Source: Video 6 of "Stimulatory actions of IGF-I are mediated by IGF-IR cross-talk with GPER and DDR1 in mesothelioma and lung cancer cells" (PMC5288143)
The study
The authors treat human IST-MES1 malignant mesothelioma cells and A549 lung cancer cells with the growth factor IGF-I or with collagen I (COL1), and test the roles of the receptors IGF-IR, GPER and DDR1 using inhibitors and gene silencing.

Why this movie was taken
It is one of a set filming the motility of IST-MES1 cells. Videos 1-6 concern IGF-I, COL1 and the DDR1 inhibitor DDR1 IN; Videos 7-12 concern silencing of IGF-IR or GPER. The exact treatment here is unsure; if it is Video 6, it belongs to the inhibitor set. Single panel, greyscale transmitted light, no fluorescent marker. Cells were kept at 37 °C and 5% CO2 and imaged every 10 min for 8 h; no clock is printed. Scale bar 200 µm in the first frame; the picture appears enlarged by the last frame, so outward shifts of the whole field are not cell movement.

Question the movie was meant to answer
How do the cells move and change shape over the recording under this treatment?

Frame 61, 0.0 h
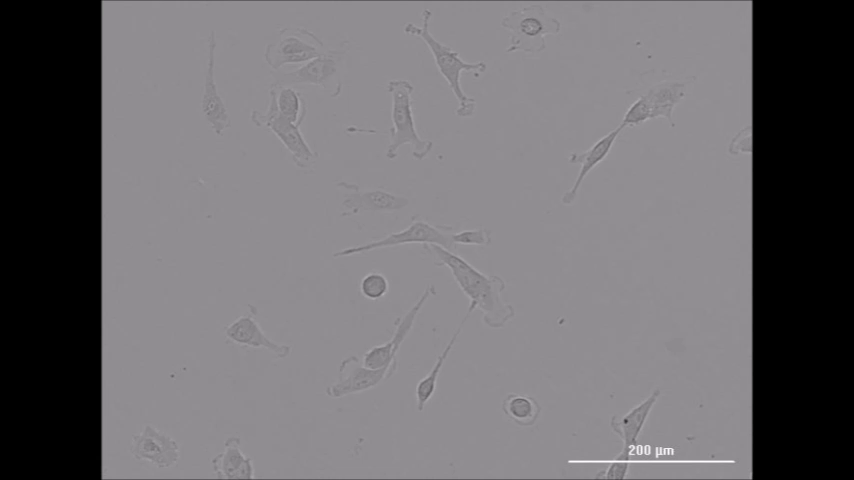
These mesothelioma cells are attached, sparse and mostly polarised, ready to crawl as individuals or in loose pairs, without forming a sheet. Each cell moves by pushing out a thin, actin-driven lamellipodium, gripping the substrate through adhesions, and pulling its rear in by actomyosin contraction. The large cell in the close-up shows the front of this cycle as a broad, scalloped lamella, while its slender neighbour touches it through a long, thin process that could be a retracting tail or a searching protrusion. Several cells carry competing protrusions at two or three ends, so they have probably not settled on one direction.

A few cells are rounded. Two keep a thin skirt of lamella around a compact body, which fits spreading or partial retraction; one is a smooth sphere without a skirt, perhaps in mitosis, loosely attached or dying, which a still cannot decide.

The film's title card reads "IGF-I + DDR1 IN", so these cells receive the growth factor together with the DDR1 inhibitor. In general, IGF-IR drives protrusion through PI3K and MAPK signalling. DDR1 is a collagen receptor kinase, but in breast cancer cells IGF-I also triggers its phosphorylation without collagen, and silencing DDR1 reduces IGF-I-stimulated migration (PMC4599258). The experiment therefore asks how far IGF-I-driven motility depends on DDR1. The machinery for movement is clearly in place, but one frame shows neither speed nor direction, and without a control it cannot reveal a drug effect.

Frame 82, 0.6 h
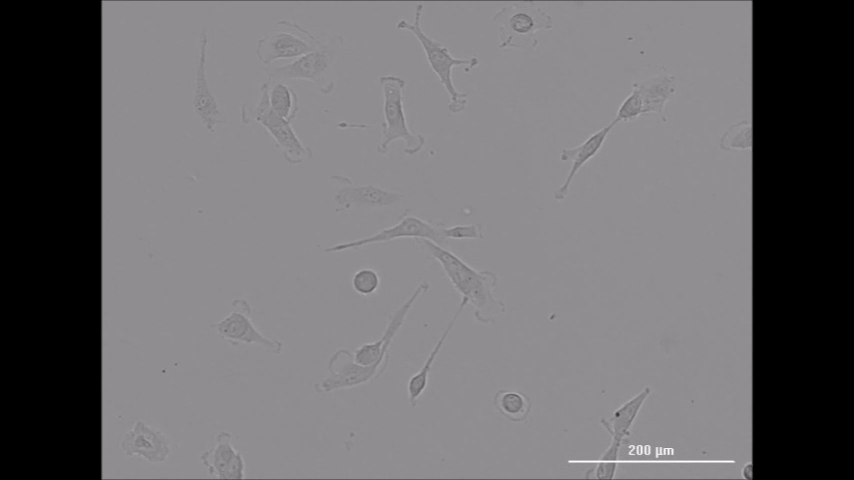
Over this first half hour the cells remodel their edges more than they travel. Measured against the debris, which tracks the whole-field drift, most bodies have moved only a few µm. A small cell away from the close-up pair has widened its narrow upper process into a rounded lamellipodium, and a cell in the lower-left pair bulges a similar lobe, probably through Arp2/3-driven actin growth. A cell in the upper-right chain has instead pulled in part of its outer margin, so protrusion and retraction are both active but are not yet coupled into sustained crawling.

The large cell keeps its scalloped lamella with little net advance. The slender neighbour's long process stays in contact, neither clearly lengthening nor shortening, so adhesion at its tip probably balances contraction; tail or probe remains open.

The smooth sphere has neither spread nor divided, which still allows mitosis, weak attachment or death. Slow movement would fit DDR1 inhibition, but also ordinary slow migration.

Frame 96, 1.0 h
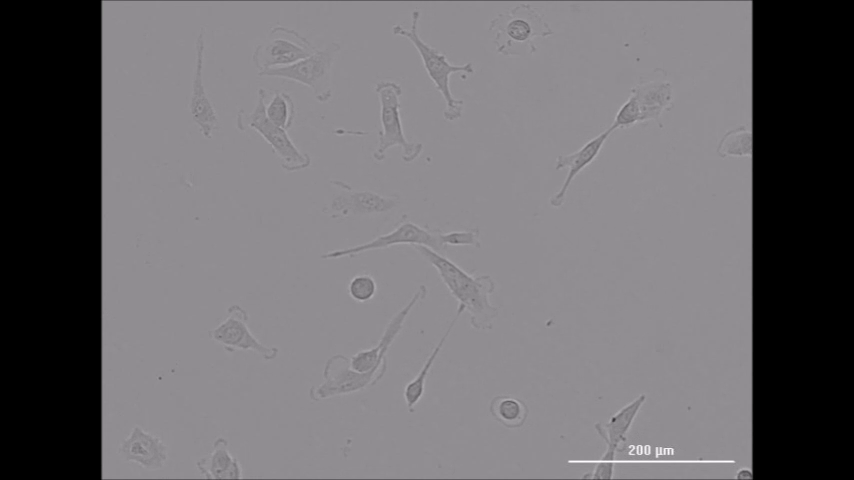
The cells keep reworking their margins without turning protrusion into travel, so the rate-limiting step is probably sustained polarity or rear release rather than actin assembly. In the upper-left pair, the upper cell's folded, ruffled edge has settled into a smoother, broader lamellipodial arc. The small cell at the lower left keeps its widened lobe while its side spike shortens. The outer cell of the upper-right chain, which had pulled in its margin, now seems to push out a faint new lobe there, which suggests local cycles of protrusion and retraction. Corrected for field drift, most bodies have barely moved.

The large cell and its slender neighbour also hold position; the contact persists and the neighbour does not haul itself in.

Two round bodies briefly lay beside the skirted round cell and were gone by the next frame, probably floating cells drifting past rather than division products. That cell and the smooth sphere are otherwise unchanged.

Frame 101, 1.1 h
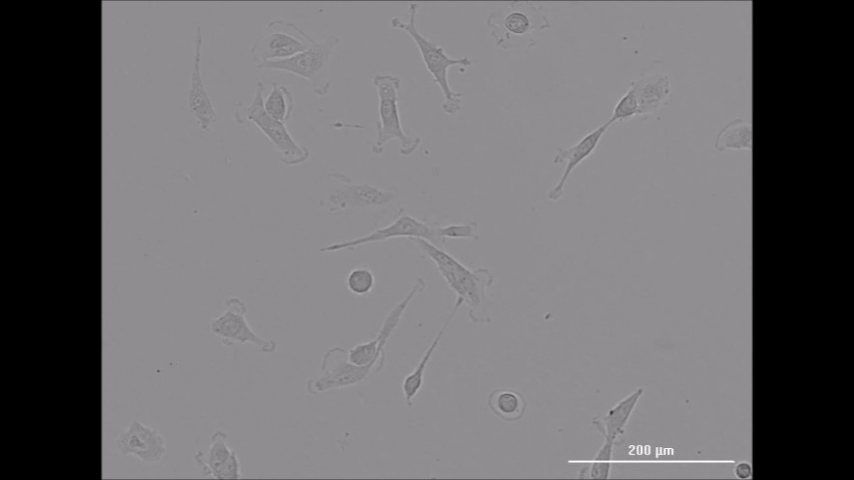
Over these ten minutes the cells hold their ground: once the shared drift is removed, every body I can follow has stayed put, and only the thin margins are being reworked. The flat cell above the close-up group keeps the raised fold along its upper edge; the fold is only a little fainter, which a slight change in ruffle height or focus would explain, so I cannot say that it is settling onto the substrate. The spiky cell in the lower-left corner appears slightly smoother along part of its rim, perhaps because lamella has filled in between its points, but this is also within what focus could produce.

The large cell keeps both lobes of its lamella without advancing, although the margin between them may have drawn in slightly. Its slender neighbour's process keeps its length and contact, so any tension in it is still balanced by adhesion. The smooth sphere shows neither a cleavage furrow nor spreading, and its identity stays open. Ten quiet minutes cannot separate drug inhibition from slow baseline migration.

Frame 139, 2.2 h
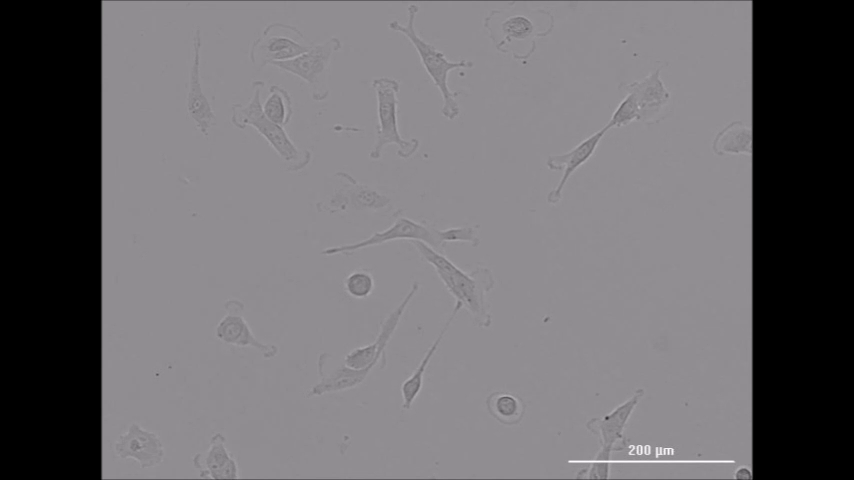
The cells are spreading and reshaping in place, with lamella growth still outpacing body movement. The clearest case is the skirted round cell at the top: its compact body begins to flatten, mostly between 1.4 and 2.0 h, as its skirt expands into broad lobes, though the body is still rounded. That resolves its earlier ambiguity towards spreading, probably because new adhesions let actin-driven protrusion pull the body flat. The skirted cell lower down stays rounded.

Elsewhere, gains and losses coexist. The upper-left pair extends clearer lamellae, while the elongated cell of the lower-left pair loses its rounded tip lobe and tapers. The large cell's two lobes separate as the margin between them draws in, suggesting local retraction between adhesive sites. The flat cell above it keeps its marginal fold and forms a small curled lobe at its opposite end.

Relative to drifting debris, most bodies remain put, and the slender neighbour's process holds. The smooth sphere has neither divided nor spread for over two hours, making normal mitosis less likely. Protrusion therefore persists under this treatment, though a DDR1 effect on migration needs a control.

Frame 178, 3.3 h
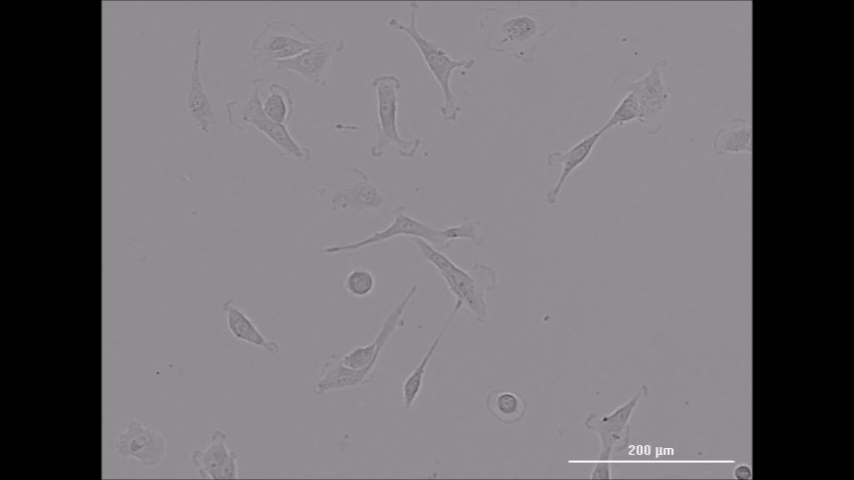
The cells are still mostly rebalancing protrusion and retraction in place, but one of them now gives up a protrusion and shifts its body. The small cell to the left of the close-up pair loses the rounded lobe it had held since early on, draws in its bulging flank by about 2.8 h, and becomes a spindle. Its two ends stay roughly anchored while the body moves about 10 µm away from the withdrawn flank, toward the axis between them and its lower-right process. Contraction between the end adhesions, with local loss of grip at the flank, would explain this; whether either end becomes a true front is still open.

Elsewhere, a cell in the upper-left cluster pushes out a broad, thin lamella, while its neighbour above pulls in its lower process. The lower-left pair withdraws much of its side lamella, and the large cell keeps one clear lobe as the other draws in slightly. The skirted cell at the top flattens further, supporting spreading.

The slender neighbour, lower skirted cell and smooth sphere barely change. Protrusion and contraction clearly work, yet displacement remains small.

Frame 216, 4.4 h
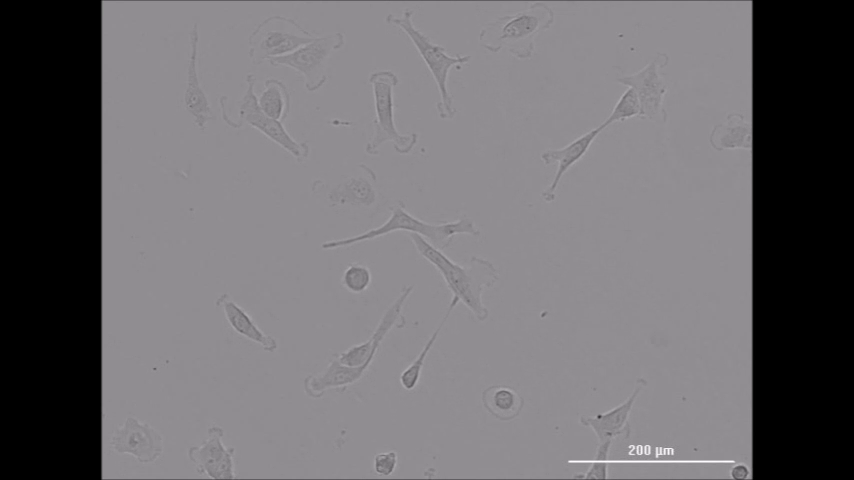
The slender neighbour now completes a rear retraction, one of the few real body movements so far. Its free, pointed end pulls in almost 20 µm, mostly after 3.7 h, and rounds off. The body shifts less than half as far toward the large cell, while the contact holds. Actomyosin probably shortens the cell once adhesions at the free end let go. The long process thus works as the forward anchor here, weakening the earlier idea that it is a retracting tail, though no broad lamellipodium pulls it ahead.

The large cell's side lobe widens into a broad, ruffled fan without carrying the body along. The skirted cell at the top lengthens its flattened body into an oval within its spreading lamella. The small spindle cell carries small rounded lobes at both ends and its body shifts only 2-3 µm, so neither end is yet acting as a front. In the upper-left pair, the cell that withdrew its lower process extends a lobe there again.

The smooth sphere and lower skirted cell are unchanged. A rough body that appears near the bottom edge in the last frame probably floated in. Rear release is thus possible under this treatment, but infrequent.

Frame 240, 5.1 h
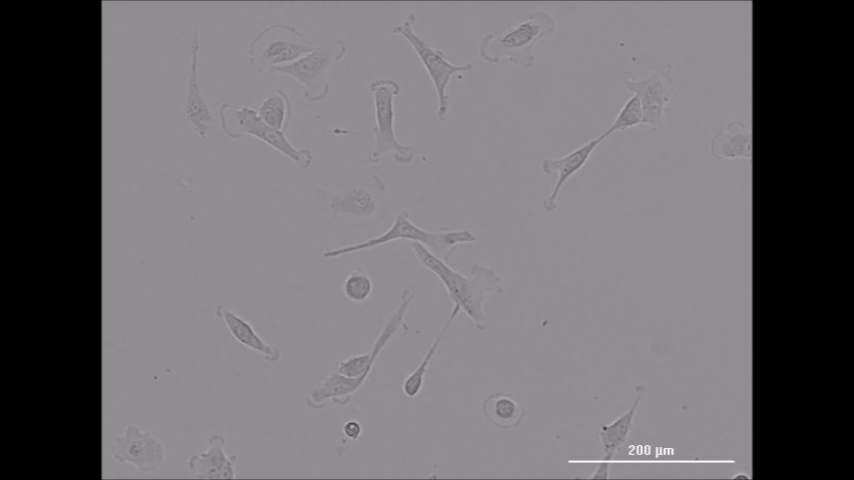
The cells can still let go abruptly, but release remains local and does not become travel. In the upper-left cluster, the cell with the broad side lamella keeps its upward spike until about 5.0 h, then pulls in roughly 30 µm of it within about ten minutes while the lamella stays spread. A collapse this fast fits failure of tip adhesions under stored actomyosin tension. It leaves that side of the cell with one dominant protrusion, though the body has not yet followed it.

The lower-right cell draws in its side process and narrows into a spindle. The lower cell of the lower-left pair builds a small lobe on its flank, and the upper-left pair lengthens its regrown lower lobe, so protrusion continues.

After correction for drift, the slender neighbour pauses after its rear release, its anchor and process length holding. The large cell, lower skirted cell and smooth sphere barely change. The rough body near the bottom has left, and similar bodies come and go, supporting floating cells or fragments.

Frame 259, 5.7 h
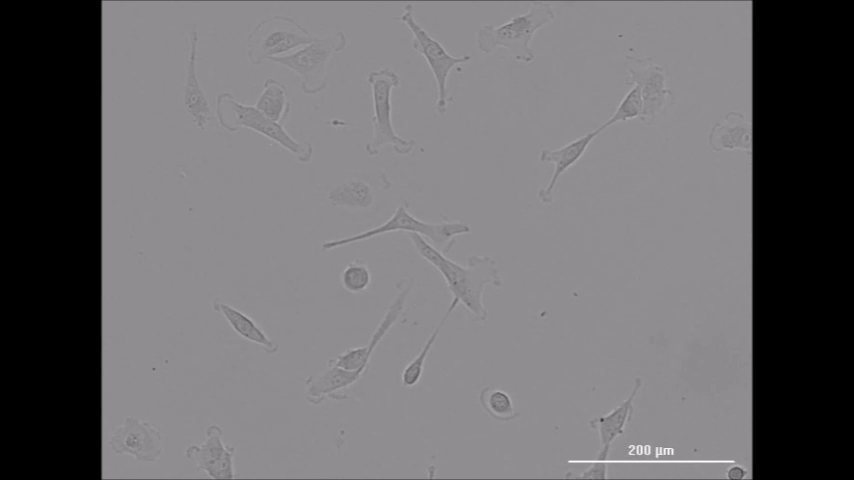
The lower skirted cell, almost unchanged for five hours, now breaks its symmetry. Its body stays round inside a broad skirt until about 5.5 h; then, within about ten minutes, it becomes oval and tapers toward the lower right. The skirt disappears along the upper-right side but persists as a crescent of lamella on the lower-left side, with a drawn-out corner at the lower right. Cortical contraction with uneven adhesion could start such a polarity. The body has moved only about 4 µm, toward the retained crescent, so this is not yet crawling.

The skirted cell at the top, already spread, turns its rounded margin into concave arcs between pointed corners, mainly after 5.6 h, as expected when tension pulls in the edge between firmer adhesions.

The small spindle cell's end lobes shrink and partly return, which fits unstable protrusion at both ends rather than one committed front. The lower-left pair's flank lobe broadens, and the lower-right cell regrows a short side process.

The slender neighbour and large cell nearly hold position. The smooth sphere still neither spreads nor divides. Shape remodelling therefore continues under this treatment with little travel.

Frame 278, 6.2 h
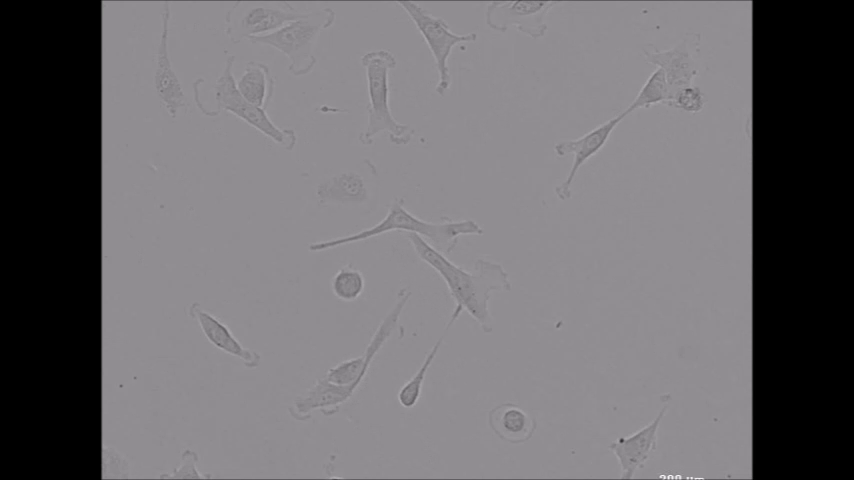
From 5.7 to 6.1 h most cells hold position. The lower skirted cell stays oval without advancing, so its symmetry breaking has not become crawling. The large cell gains a sharper waist by 6.1 h, either local contraction or a boundary between two overlapping cells. The slender neighbour sprouts a small foot at the end it had retracted while its body edges closer to its contact. In the upper-right chain the cells on either side of the thin link are about 79 µm apart, compared with 65 µm at the start, so the link is being drawn out slowly without breaking.

The 6.2 h frame does not continue this sequence. In one step, along with an enlargement of about 12%, four unconnected cells return to earlier shapes: the lower skirted cell is round in its skirt, the upper-left cell has the spike it pulled in after 5.0 h, the small spindle cell has end lobes, and the top skirted cell has a rounded margin. The whole field matches the 5.0 h image, so the film has cut back. The rough body beside the upper-right chain is then not a new arrival, and these reversals are not evidence of re-spreading or a drug response. New images come every ten minutes of recording, which puts the 6.1 h frame nearer 7.3 h of real time.

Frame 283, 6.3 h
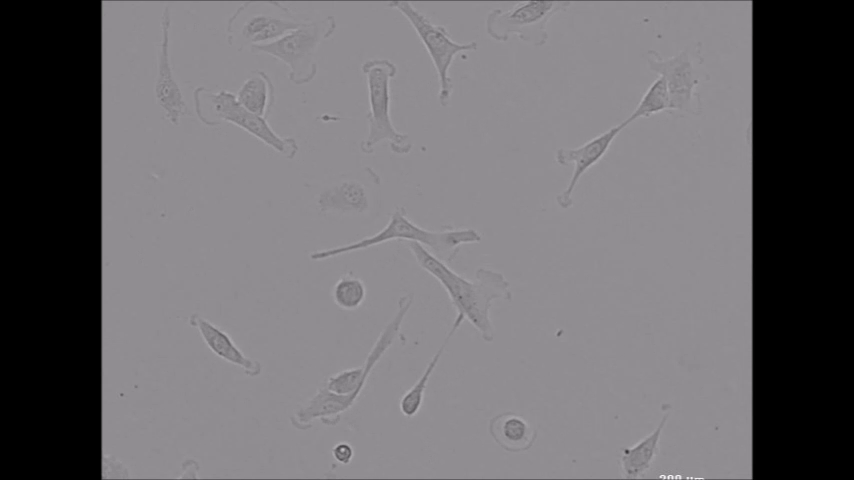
The cell in the upper-left cluster pulls in its long upward spike in one step and rounds off that corner, while its broad side lamella stays spread. The lower-right cell also draws in its side margin and narrows toward a spindle. I described these same two changes at about 5.0-5.1 h, and the lower skirted cell is again round, as it was then. This supports a film cut rather than re-spreading, so the spike's loss is almost certainly the same tip release shown again, not a second event. Failing tip adhesions under actomyosin tension remain the likely cause.

Once the shared downward shift is removed, the slender neighbour keeps its anchor and process length, and the large cell keeps its fan-shaped lamella. The smooth sphere is unchanged. The rough body beside the upper-right chain is gone, leaving the lamella there intact, and a similar one lies near the bottom edge, consistent with floating cells or fragments. No new evidence of sustained crawling appears.

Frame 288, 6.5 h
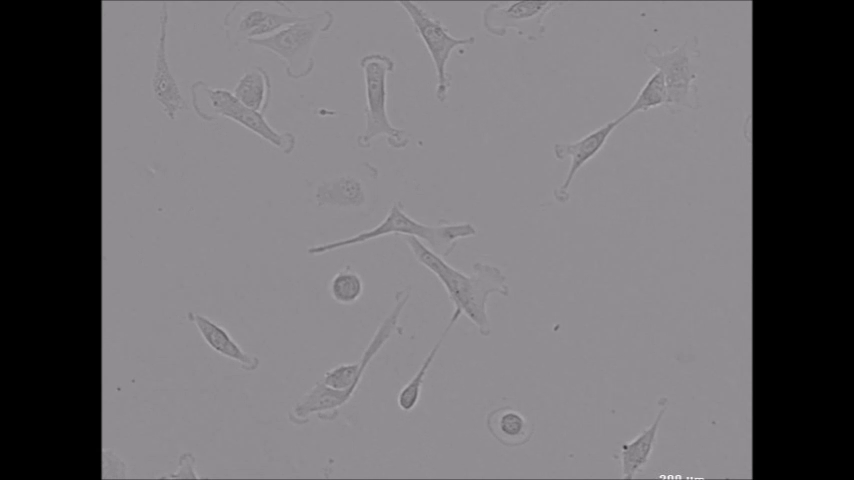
The cells stay anchored over this short interval: bodies, tips and debris shift together, so almost none of the apparent motion is crawling. The slender neighbour keeps its contact with the large cell and its process length, so adhesion there still balances contraction, and the large cell's ruffled fan does not carry its body forward.

Only margins are reworked. The elongated cell of the lower-left pair narrows its rounded upper tip, while its flank lobe persists. The flat cell above the close-up group seems to open its marginal fold into a small rounded lobe, though focus could contribute. Such changes fit local actin turnover without rear release.

The round body near the bottom edge is gone, probably a floating cell. I noted the same departure at about 5.1 h, which further supports a replayed segment, so this stillness is not independent evidence of lasting arrest. The smooth sphere and lower skirted cell are unchanged.

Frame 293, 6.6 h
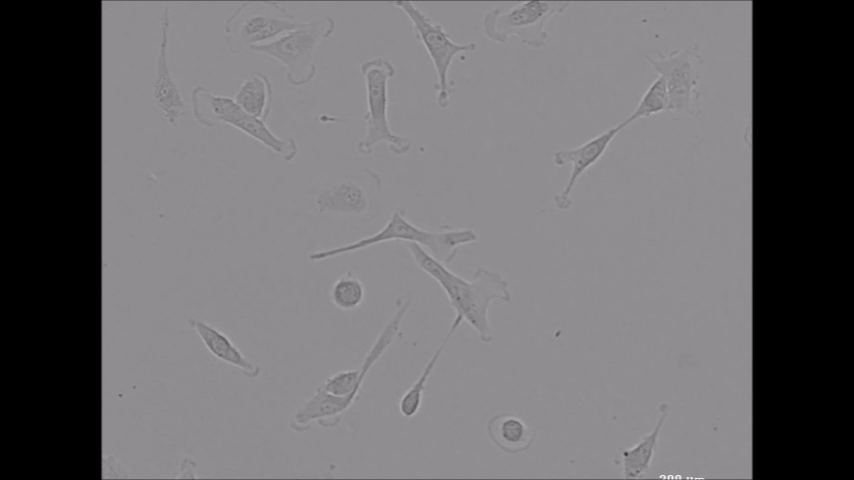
The cells keep their grip and rework only thin edges: after removing the downward shift shared with fixed debris, no body has crawled measurably. The flat cell above the close-up group settles its rounded marginal lobe into a thin, faint fold, the usual fate of a ruffle that fails to adhere, though focus could contribute. The small spindle cell loses some of the rounded lobe at its lower end and tapers, while the lower-left pair's flank lobe persists and perhaps widens. Actin turnover therefore continues at separate sites without rear release.

The slender neighbour's process keeps its length and its contact with the large cell, whose ruffled fan still does not carry its body forward. The smooth sphere is unchanged, and the lower skirted cell remains round in its skirt.

The spindle's lobe loss repeats a change I placed between 5.1 and 5.7 h, with the skirted cell not yet oval, so this still looks like replayed footage and adds no independent evidence about the treatment.

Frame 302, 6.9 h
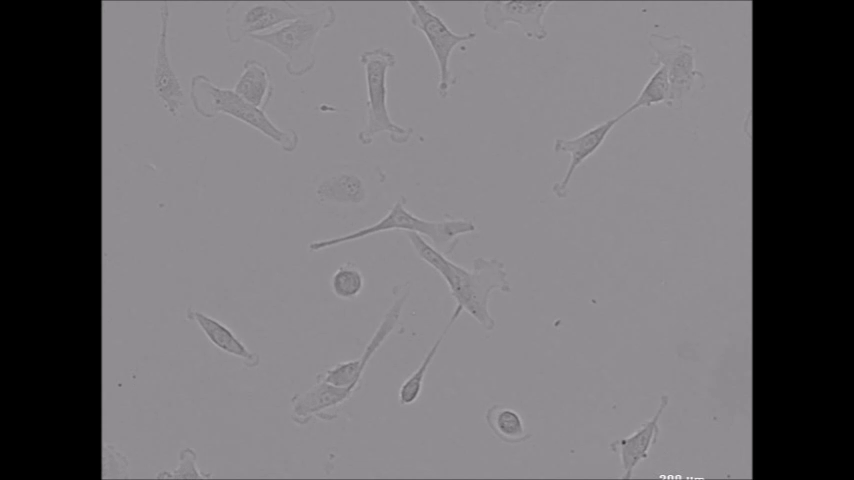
The lower skirted cell breaks its symmetry: its body goes from round to oval, and its skirt vanishes along the upper-right side while a crescent of lamella remains on the lower left, with a drawn-out corner at the lower right. This happens almost entirely in the last step, consistent with cortical contraction against uneven adhesion. The body moves only a few µm toward the crescent, so a front-rear axis may be forming without crawling.

The top skirted cell's rounded margin is being pulled into concave arcs between corners, while the lower-right cell pushes out a short side process again. The lower-left pair's lower end broadens slightly, and the flat cell's marginal fold persists as a short curl.

I described the first three changes at 5.5-5.7 h, and they recur here in the same combination, image for image, so this is the same episode replayed rather than new polarisation. The replay keeps the original spacing, so the change in the skirted cell did take about ten minutes, but it must be counted only once.

Corrected for the shared upward shift, the slender neighbour keeps its contact with the large cell, and the smooth sphere is unchanged.

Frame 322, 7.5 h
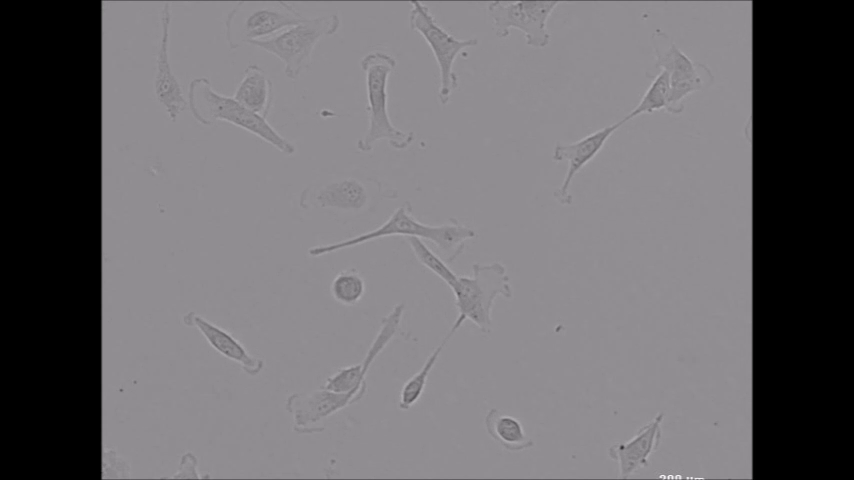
One cell now gives up a long process in the last step, letting go at one end as lamella persists elsewhere. The elongated cell of the lower-left pair pulls in its faint upper tip while the lamella at the pair's opposite end smooths and spreads outward, a front-rear pattern that could precede crawling. Probably actomyosin tension overcame tip adhesion. The lower-right cell keeps its sharp upper process, with a thin sheet of lamella along its side. The small spindle cell forms a rounded lobe at its upper end again.

The flat cell above the close-up group gradually extends thin lamella on both sides, and the outer cell of the upper-right chain swings its lamella outward and down while drawing in its upper margin. The thin link in that chain stays intact and stretched.

The "large cell" narrows to a sharp neck by 7.4 h, so it is more likely a spindle cell touching or overlapping a fan-shaped one. That waist matches 6.1 h, and the last image follows directly on it with no skipped interval, so the replay ends here and the tip retraction is a new event of about ten minutes.

The slender neighbour edges a little closer to its contact and keeps a small foot at its once-retracted end. The smooth sphere and oval skirted cell stay put.

